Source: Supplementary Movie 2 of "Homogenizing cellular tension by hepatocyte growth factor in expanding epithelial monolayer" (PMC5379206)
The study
The authors grow Madin-Darby canine kidney (MDCK, strain II) epithelial cells as confluent circular islands, nominally 700 µm across with about 1,000 cells, on collagen-coated polyacrylamide gel (6 kPa). A PDMS mask confines the cells and is then removed, leaving free surface around the island. They measure cell motion, traction on the gel and tension between cells, with and without hepatocyte growth factor (HGF).

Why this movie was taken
It is the HGF-treated island (10 ng/ml is the stated dose); a separate movie shows the untreated control. Single panel, phase contrast, 5x objective, no fluorescent marker shown. Each frame is stitched from a 2 × 2 grid of overlapping images, so seams and black edges can appear. One frame every 10 min; the printed clock runs from 0 to 710 min. The supplement describes the span as 1 to 12 h after mask removal, so how clock zero relates to mask removal is unsure. Scale bar 500 µm.

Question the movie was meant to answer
How do the island, its boundary and the cells within it behave over about 12 h in the presence of HGF?

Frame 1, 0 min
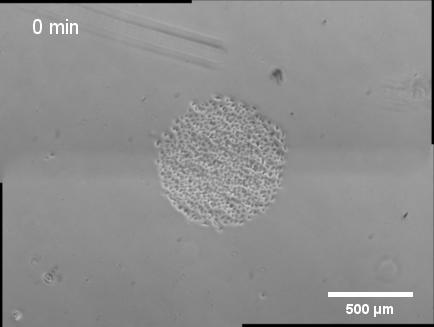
The MDCK island is a small sheet of kidney epithelium in which E-cadherin junctions couple neighbouring actomyosin networks, while integrins grip the collagen on the soft gel. In such sheets, freed edge cells usually extend lamellipodia into open space and pull on the gel, and junctions pass that tension inward so that rows behind are drawn along. HGF, which binds the receptor Met, is known from other work to act through Rac1, MAPK and PI3K, raising spreading and motility and, within about 4 h, loosening MDCK junctions until cells scatter (PMC5344233). The experiment therefore asks whether a confluent island under HGF expands as a connected sheet or breaks apart.

At clock zero the cells still hold the disc shape imposed by the mask, about 770 µm across, with bare gel all around. They are tightly packed, each a small refractile unit with no visible gaps, which suggests they are still tall and little spread. The margin is nearly circular but rough at the scale of single cells, with a small group protruding at one point and no broad, flat lamellipodia resolved at this magnification. The disc is already wider than the nominal 700 µm. If about an hour has passed since the mask came off, its edge cells may have crept out by about two cell widths, though mask size could vary. Phase contrast cannot show Met activity, junction proteins or forces, so HGF's effect must be judged from movement and shape.

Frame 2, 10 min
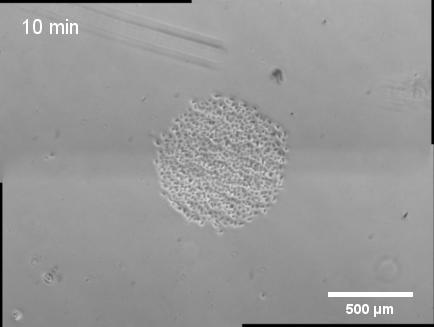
The edge cells may be starting to push into the free space, but the island as a whole has barely changed. Specks on the gel stay in place while the margin sits slightly farther out in several places, by less than about one cell width, so this is probably real cell movement and not stage drift. It is clearest at the lower margin, where the small protruding group noted earlier reaches a little farther and the edge beside it looks more notched. The side facing right has hardly moved.

Such patchy advance would fit individual edge cells extending Rac-driven protrusions at different times, although lamellipodia are not resolved here. The interior remains tightly packed with no gaps, and no cell has clearly detached, so there is no sign of scattering. One 10-min step is too short to credit HGF, since freed edges also spread without it.

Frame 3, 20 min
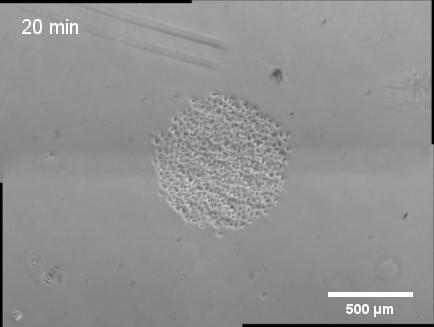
Edge cells are now moving outward around most of the island, including the side facing right, which had hardly moved before. There, a few cells jut out near its upper part. Because the left, upper and lower margins also sit slightly farther out while specks on the gel stay put, this is expansion and not drift. The advance is roughly 10 µm at most, about half a cell width, and still uneven, as expected if individual edge cells protrude and gain grip on the collagen at different times.

The leading cell at the lower margin has moved a little farther and now looks almost separate from the sheet, and another small body stands just off the lower-left edge. Either could be loosening its junctions, but a thin, low-contrast lamella or tether could still join it to its neighbours, so this is not yet scattering. The interior remains gap-free, so the sheet is probably still mechanically connected; HGF's contribution cannot be separated from ordinary free-edge spreading.

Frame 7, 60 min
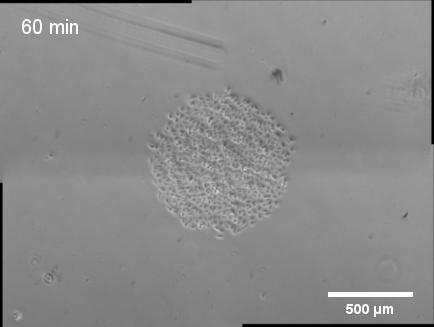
The sheet is now expanding as a connected layer, its edge cells crawling outward on all sides and staying joined to those behind. In 40 min the margin gains roughly 20-30 µm per side, about one cell width, widening the island from about 800 to 870 µm while specks on the gel stay put. The advance is fairly steady, so division alone is unlikely to explain it; cells are probably spreading into more area each. The interior has lost some contrast, which would fit flattening, though focus could contribute.

Edge cells still lead unevenly: a small group near the top grows into a point, and cells at the left shoulder jut outward as short, separate projections, possibly the start of leader-cell fingers. The near-detached cell at the lower margin hardly moves while the sheet closes most of the gap behind it, which weakens the earlier suspicion of scattering. No interior gaps open, so HGF has not visibly broken up the sheet; whether it speeds expansion requires the control.

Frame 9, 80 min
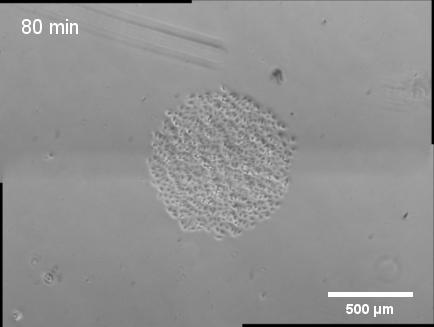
The island is still expanding as a connected sheet, but slowly: most of its edge gains only about 5-10 µm in 20 min, a fraction of a cell width. The edge cells are also rearranging. The pointed group at the top shifts roughly 30 µm along the margin, toward the left, while gaining little radially, so these cells are not simply crawling straight out. A pull from neighbours or new grip to one side could both produce this.

At the left shoulder the separate projections become part of a fuller edge, either by drawing back or by neighbours filling in beside them. This weakens my earlier suggestion that they were starting leader-cell fingers; they now look more like transient protrusions. At the lower margin the leading cell stays nearly in place and close to the sheet, giving no sign of escape. No gaps open inside, so junctions probably still hold the cells together, and HGF has caused no visible scattering.

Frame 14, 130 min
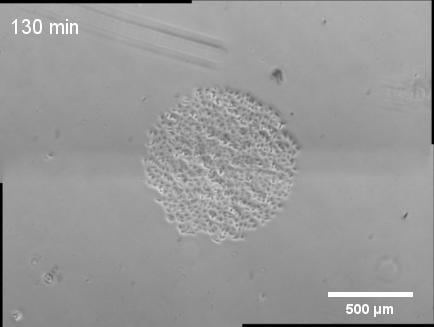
The whole island is spreading as a connected sheet, interior and edge together. The width grows from about 875 to 930 µm, roughly 25-30 µm per side in 50 min, so the margin has not stalled after its slow 80-min step. The interior moves too: its texture drifts outward, faster with distance from the centre, reaching nearly 30 µm/h close to the edge. Cells across the sheet are therefore moving apart or enlarging, as expected if edge cells draw on the rows behind, although interior cells crawling on their own would look the same. Area rises by roughly a tenth, more than division alone would probably supply in this time. Interior cells now look broader and easier to tell apart, supporting flattening and spreading.

The pointed group at the top is absorbed by 100 min as neighbouring cells advance around it, another transient protrusion. A new corner of cells pushes out on the right shoulder, while small notches persist along the lower-left and lower margins, so edge cells still advance unevenly. A few bright or rounded cells appear briefly inside; these may be dividing or being extruded, but daughters are not resolved. No gaps open and no cell escapes, so HGF has still not visibly caused scattering.

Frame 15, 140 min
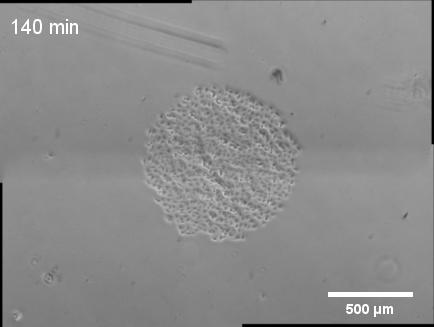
The island is still creeping outward as a connected sheet, but 10 min adds little. The left flank and right shoulder each gain roughly 5-10 µm, well under a cell width and close to the limit of what can be measured here, while most of the margin looks unchanged. The same edge groups remain recognizable, including the right-shoulder corner and the lower-left notches, so edge cells are probably extending and renewing their grip on the collagen without reorganizing into new leaders.

The long-lingering cell at the lower margin now sits flatter against the sheet, or slightly drawn in, which fits an intact junctional connection rather than escape. Inside, the pattern of bright and dark cell borders shifts, most obviously near the centre. Cells there may be changing height or sliding past one another, but overall brightness also changes, so this is weak evidence for movement. No gap opens and no cell detaches, so HGF has still not visibly dispersed the sheet.

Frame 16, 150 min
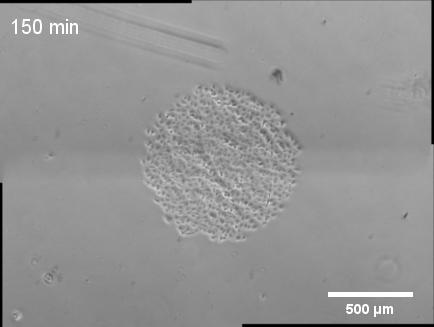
The sheet keeps expanding at the pace of the past hour, about 25 µm/h per flank, which is only some 4-6 µm in this 10-min step, and the outward movement is uneven. The cells forming the right-shoulder corner hold their position, while edge cells just below them reach roughly 10 µm farther out, under one cell width, making that flank slightly fuller. Elsewhere single edge cells gain a few micrometres at most, too little to judge one by one. This would fit neighbours catching up with cells that led earlier, as with the projections absorbed at the left shoulder, although one step cannot show that it will last.

The lower-left notches persist, and the cells along the lower margin remain joined to the sheet. The strong contrast among the central cells at 140 min has faded, but the bare gel has also brightened, so illumination or focus may explain much of it; this further weakens my suggestion of sliding or height changes there. No gap opens and no cell leaves, so the junctions probably still hold under HGF.

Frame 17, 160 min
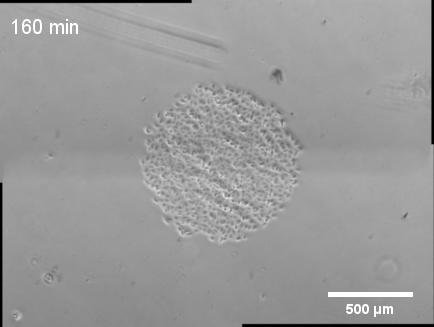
The sheet is still advancing at its recent pace: averaged around the margin, the edge gains about 3-6 µm in 10 min, so the connected expansion has not paused even though few single edge cells visibly move. The right-shoulder corner and lower-left notches persist, suggesting that the same edge cells still hold their grip on the collagen and no new leader group has taken over.

The clearest change is a single edge cell on the left shoulder, which sits roughly 10 µm farther out and now looks rounder, with a bright rim around a darker centre. It may be rounding for mitosis, when cells weaken their substrate adhesions and their cortex stiffens, or it may be losing grip on its neighbours. One frame cannot separate these, and a thin connection could be invisible here. Two daughters would support division; continued outward movement would suggest detachment. No gaps open inside, so one rounded cell is not evidence of HGF-driven scattering.

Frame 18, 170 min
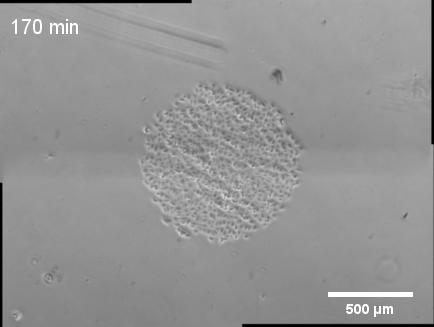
The island is still crawling outward as one sheet, without slowing: averaged around the margin, the edge gains about 3-8 µm in 10 min, with perhaps slightly more below the right-shoulder corner, where neighbours were already catching up. The established notches and corners persist, so the same edge cells probably keep their hold on the collagen.

The rounded cell on the left shoulder stays beside the sheet, more compact and at most about 5 µm farther out. No daughters are resolved, but mitotic rounding can outlast one frame, so division remains possible; so small a movement gives little support to escape. At the lower margin, toward the right, another edge cell now stands out as a small, separate-looking body. It could be rounding or loosening a junction, though a thin attachment would be invisible here.

The lower-left edge group loses its bright rim while staying in place, which may reflect flattening or changing optical contrast. No interior gap opens, so these isolated edge changes do not amount to HGF-driven scattering.

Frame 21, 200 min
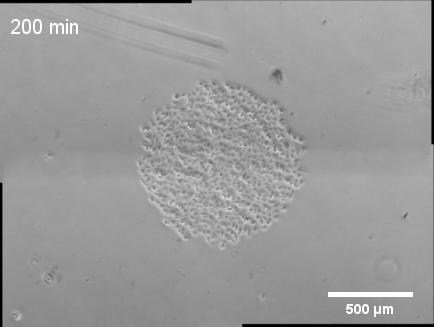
The sheet keeps expanding at the same steady pace, about 24 µm/h per flank: edge cells gain roughly 10-20 µm on most sides in 30 min, widening the island from about 970 to 1,000 µm. At the lower margin the leading cells reach up to about 30 µm farther out, and the small separate-looking body beside them is taken back into the edge as neighbours advance. That argues against its escape.

The left-shoulder cell stays round at 180 min, then loses its ring-like outline by 190 min within a fuller edge. It has probably re-spread, perhaps after dividing, though daughters cannot be identified; detachment now looks unlikely. A new projection grows on the upper-left margin, with a notch beside it, so leadership at the edge is still changing hands. The lower-left edge group also loses its dark relief, which fits flattening.

One interior cell turns bright and compact by 200 min, possibly in mitosis or being extruded. No gaps open, so HGF has not visibly broken the sheet's cohesion.

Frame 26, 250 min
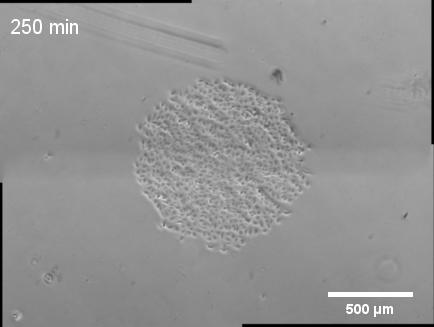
The sheet keeps expanding while connected, but unevenly. The right flank gains roughly 20-40 µm in 50 min, depending on whether its projections count, and the other sides about 15-30 µm, so the island grows from about 1,000 to 1,050 µm across. Area rises by nearly a tenth, so cell spreading probably still contributes more than division. On the right flank, two groups lead with a recess between them; on the upper left, neighbours largely fill in the notch beside the recent projection.

Along the lower left, the edge becomes smoother and straighter, ending in a corner cell group. Elsewhere, such edges can carry a contractile actin cable between leading groups, but actin is not visible here.

By 240 min, a narrow dark furrow runs obliquely through the lower-right sheet toward the margin, and it persists at 250 min. Cells there may be separating, thinning or aligning under tension; bare gel is not resolved. It is the first candidate for lost cohesion, but no cells have clearly scattered.

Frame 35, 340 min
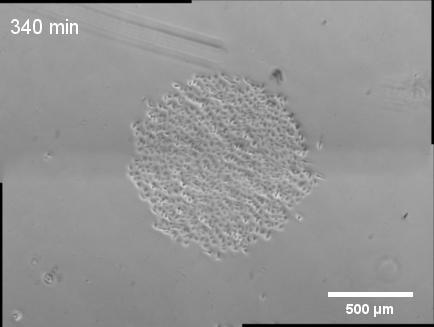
The sheet keeps expanding as a largely connected layer, but individual edge cells now seem to be breaking away, the first good evidence of dispersal here. On the right flank, a cell or small cluster from the upper leading group appears separate by 300 min and moves out roughly 60 µm over the interval, while the edge behind it barely advances. Bare gel now seems to lie between them, which fits junctions failing under the leader's pull, though a thin tether could be unresolved.

A second body separates at the lower right, where the furrow met the margin. At 320 min it was still a crescent-shaped cell at the edge; by 330 min it is small, rounded and clear of it, so it may have let go abruptly as it rounded. The furrow may have marked weakened adhesion, but mitotic rounding or later re-joining remains possible. The lower right-flank group extends into a point without detaching, and the upper-left edge breaks into short lobes.

Area rises by roughly 10-14%, with no interior hole. Weakened junctions would fit HGF, but linking it to these departures needs the control.

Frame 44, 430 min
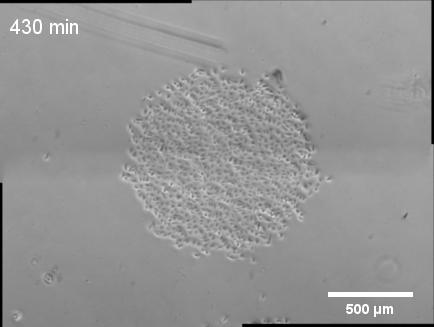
The sheet keeps spreading, and its edge cells repeatedly loosen from it and rejoin. Flanks advance about 25-45 µm in 90 min, with no side clearly favoured, and area rises by roughly a tenth. The two bodies I took as breakaways were not lasting escapes. The right-flank cell stops moving outward after 340 min, turns and slides along the margin, stays separate until about 410 min, then comes back and rejoins the edge by 420-430 min. Much of that return is its own movement, so a loosened cell can turn round and re-form contact. The lower-right one hardly moves and is rejoined by advancing cells, so the furrow no longer implies failed adhesion.

A better candidate is the leader at the point of the lower right-flank group, which separates by 400 min and stands one to two cell widths ahead at 430 min. A single cell also sits off the top margin, and small groups fray along the bottom. Weakened edge junctions under HGF could explain this, though thin tethers may be unresolved. The upper-left lobes merge, and no interior hole opens, so the bulk probably remains coupled.

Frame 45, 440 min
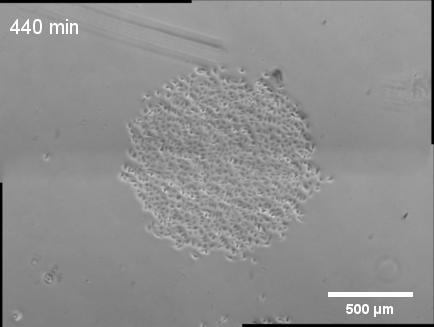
The sheet creeps outward by only a few micrometres along most of its margin, while a few edge cells move slightly faster. The right-flank leader gains roughly 5-10 µm, and low-contrast material, either a trailing process or a follower cell, now seems to occupy part of the space behind it. That weakens the case for a clean break: the leader may still be tethered, or a neighbour may be advancing to meet it, as happened with the earlier apparent breakaways.

The cell off the top margin also moves outward by less than a cell width and still looks separate. Along the upper left, edge cells stand out more individually, with narrow recesses between them, which would fit loosening lateral junctions under HGF, though rounding or contrast could look similar. Interior cell texture shifts, but no hole opens, so the bulk probably remains coupled.

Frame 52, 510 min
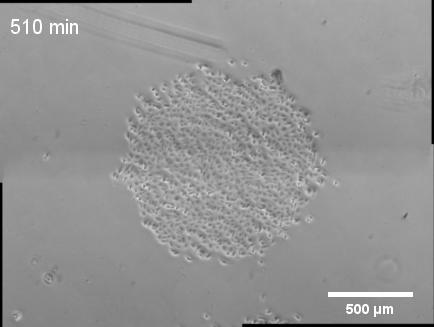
Edge cells are loosening from the sheet at more places, while the bulk still spreads as one layer. The margin advances by about 15-30 µm on most flanks in 70 min, least at the top, so the island measures about 1,250 µm across its side projections. At about 15-19 µm/h per flank, this is slower than in the first hours. Off the top margin, a second cell leaves the edge and travels about 70 µm to stand beside the first, which has also moved farther out. At the lower right, a pointed edge cell separates by about 480-500 min and looks rounder, so junction loss or mitotic rounding could explain it.

The right-flank leader stays clear of the edge, but after 490 min it stalls or drifts slightly back as the flank advances. It may still be overtaken, or held by an unresolved tether. Along the upper left, cells remain individually distinct between deepening recesses, supporting weaker lateral cohesion.

These departures fit HGF-weakened junctions acting where neighbours are fewest, but the control is needed. No large interior hole opens, so the change looks like fraying at the margin rather than wholesale scattering.

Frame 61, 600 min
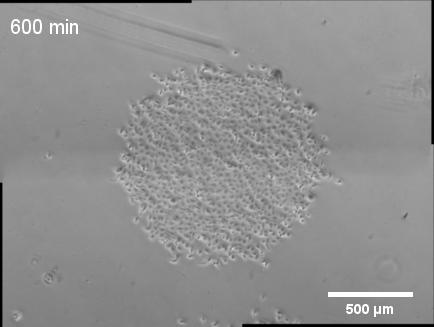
The sheet keeps spreading over these 90 min while its edge cells exchange places and partners. Growth is uneven: the left-flank point stalls or drifts slightly back, while cells on the upper-right and right flanks gain roughly 30-50 µm. On the upper left, a small file pushes out even farther beside a new recess, consistent with weaker lateral than front-to-back cohesion.

The lower-right rounded cell appears as a pair by 520 min, so mitosis is now likelier than junction loss alone; by 600 min the pair is back among the edge cells. The right-flank leader advances about 20 µm, now with followers strung out behind it, weakening the case for escape. Of the two cells off the top, one moves about 50 µm farther out, while the other moves along the margin and nearly meets it.

No interior hole opens. HGF may be making edge junctions more labile, but contacts evidently still re-form, and the bulk probably remains coupled.

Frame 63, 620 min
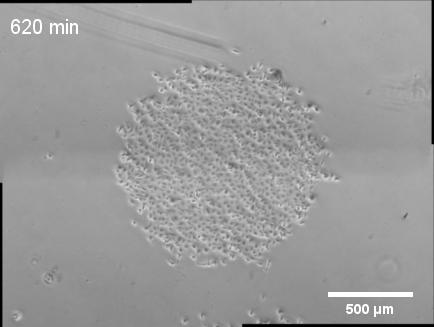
The edge cells are still making and loosening contacts while the bulk creeps outward, most of the margin gaining only a few micrometres in 20 min. The right-flank leader falls back by roughly 15-20 µm toward the sheet and shifts slightly along the margin, while the cells behind it move up, so the gap closes from both sides into a nearly continuous file. That supports a file held together front to back, perhaps with the leader pulled in by its followers, rather than the escape I suspected earlier.

At the lower left the reverse happens: one edge cell moves about 15-25 µm outward and now stands off the sheet with bare gel apparently behind it, a new candidate for junction loss, though a thin tether could be unresolved. Off the top, the outlying cell barely moves but changes from round to elongated, probably re-spreading or gaining polarity on the collagen.

Oblique rows inside look sharper, but focus probably contributes. No interior hole opens, so any HGF-driven loosening still appears confined to the edge.

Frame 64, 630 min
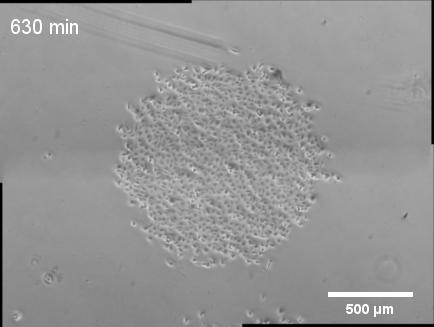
The edge cells are still testing their contacts while the bulk barely expands: most of the margin moves by no more than a few micrometres. The right-flank leader advances roughly 10 µm with its followers still strung out behind it, which supports a file linked front to back.

At the lower left, the outlying cell hardly moves, but a nearby edge cell seems to be drawn back into the sheet, so the recess beside the outlier deepens into a smooth, concave edge. The gap is therefore widening by retraction of the sheet as much as by escape, as contractile tension could produce. At the bottom left, another edge cell now stands more clearly apart, moving less than a cell width.

Inside, a cell near the centre turns bright and compact, possibly rounding for mitosis or being extruded; one frame cannot tell. No interior hole opens, so loosening remains confined to the edge. The outlying cell off the top stays elongated, favouring re-spreading.

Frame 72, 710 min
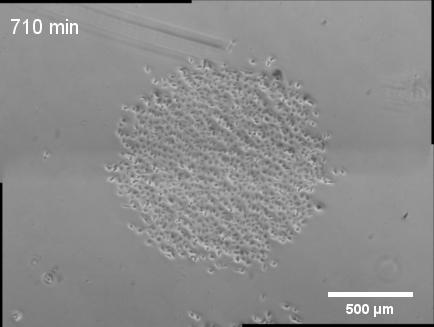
The edge cells are dispersing more clearly while the bulk, now advancing at only about 10 µm/h per flank or less, stays together. Off the upper top margin, a group that was part of the edge loosens by about 670 min into separate cells standing on bare gel. The upper-left tip cell moves roughly 50-60 µm outward and stands clear from about 650 min. On the right flank, the leading file loses its continuity: by 690 min a pair stands beyond a gap. Both its members can be followed as separate bodies from about 650 min, so it is more likely leader and follower leaving together than daughters newly divided there. That corrects my reading of a stably linked file, though tethers may be unresolved.

Contacts still re-form elsewhere: followers reach the lower-left outlier, making a short file, and the cell standing apart at the bottom left is met again by the sheet by about 680 min. The left flank gains up to about 50 µm. Near the centre, one bright spot fades by about 680 min, while another stays bright to about 700 min, later as two patches. Division is possible, but daughters are not resolved, and extrusion cannot be excluded.

Over the movie the island more than doubles its area, its interior hole-free. Under HGF, this is collective spreading with a fraying edge, probably because free-edge cells with fewer neighbours pull loose first; attributing it to HGF needs the control.

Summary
MDCK cells behave as a sheet because junctions couple their actomyosin while integrins grip the collagen; edge cells moving into free space can therefore draw on those behind. HGF, through Met, is known to raise motility and loosen junctions (PMC5344233). In this movie the island began as a compact disc about 770 µm wide, its edge moving out at nearly 40 µm/h in the first hour. By 130 min it was about 925 µm wide with a still continuous margin, and its interior was flowing outward along with the edge, faster with distance from the centre. Through 200 min, expansion ran steadily near 25 µm/h per flank, while protrusions at the edge came and went as neighbours overtook them. From about 300-340 min, edge cells separated; some later came back or were caught up by the sheet. By 440 min, isolated cells and recesses marked several flanks, and by 710 min single cells, pairs and short files stood outside much of the margin while the bulk had slowed to about 10 µm/h or less. The island's body then spanned about 1,240 µm, more where projections count. Its area had grown about 2.5-fold with no resolved interior hole, probably mainly by cell spreading, with some division; cell numbers are not resolved well enough to divide the two.

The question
The movie answers the descriptive question clearly. Under HGF the island expands on all sides (0, 130, 200, 440 and 710 min), averaging about 20 µm/h per flank and slowing from nearly 40 to 10 µm/h or less. The boundary changes from nearly smooth to frayed (compare 130 with 440 and 710 min) but stays roughly round. Interior cells move outward and stay packed, while some edge cells leave and others rejoin. So this is collective spreading with dispersal at the rim, not wholesale scattering.

The untreated control movie helps with HGF's specific effect. That island also spreads without HGF, but only about 2-fold in area and about 13 µm/h per flank on average. The largest difference comes in the first hour, at about 10-16 µm/h, when its interior hardly flows. Its margin goes a different way, into long multicellular fingers separated by smooth concave arcs, with few cells loose. HGF therefore probably speeds early spreading and replaces finger-and-arc edges with single-cell fraying. This compares one island with one island, imaged with different contrast, and a few control cells also come loose. Traction, intercellular tension and individual cell paths are not visible, and thin tethers may be unresolved.

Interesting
First, faster spreading is present from the start, but clear fraying appears only after about 5 h on the clock. In other work, HGF-treated MDCK cells visibly lose junctional complexes after about 4 h (PMC5344233), so motility may rise first and junctions weaken later; or cohesion may fall as density drops. When HGF was added relative to clock zero is not stated here. I am fairly sure of the delay, but not its cause. Adding HGF at different times and initial densities, with live E-cadherin imaging, would separate these.

Second, separation is often reversible, and cells leave in files or pairs. One right-flank cell stood off for about 2 h before turning back to the edge, and the last pair to leave there could be followed as two cells before it broke from its file. Front-to-back contacts may outlast lateral ones, though divisions and chance meetings could look similar. I am moderately sure of rejoining, less so of the contact bias. Mosaic membrane and E-cadherin labels at higher magnification, with tracking, would test it.

Third, loose cells enter the lower border of the field from about 320 min and are more widely scattered at 710 min. They probably come from a neighbouring island that is also fraying, and nearby islands might exchange signals or strain the gel. Their presence is clear; their origin is a guess. A wider field and varied island spacing would test it.

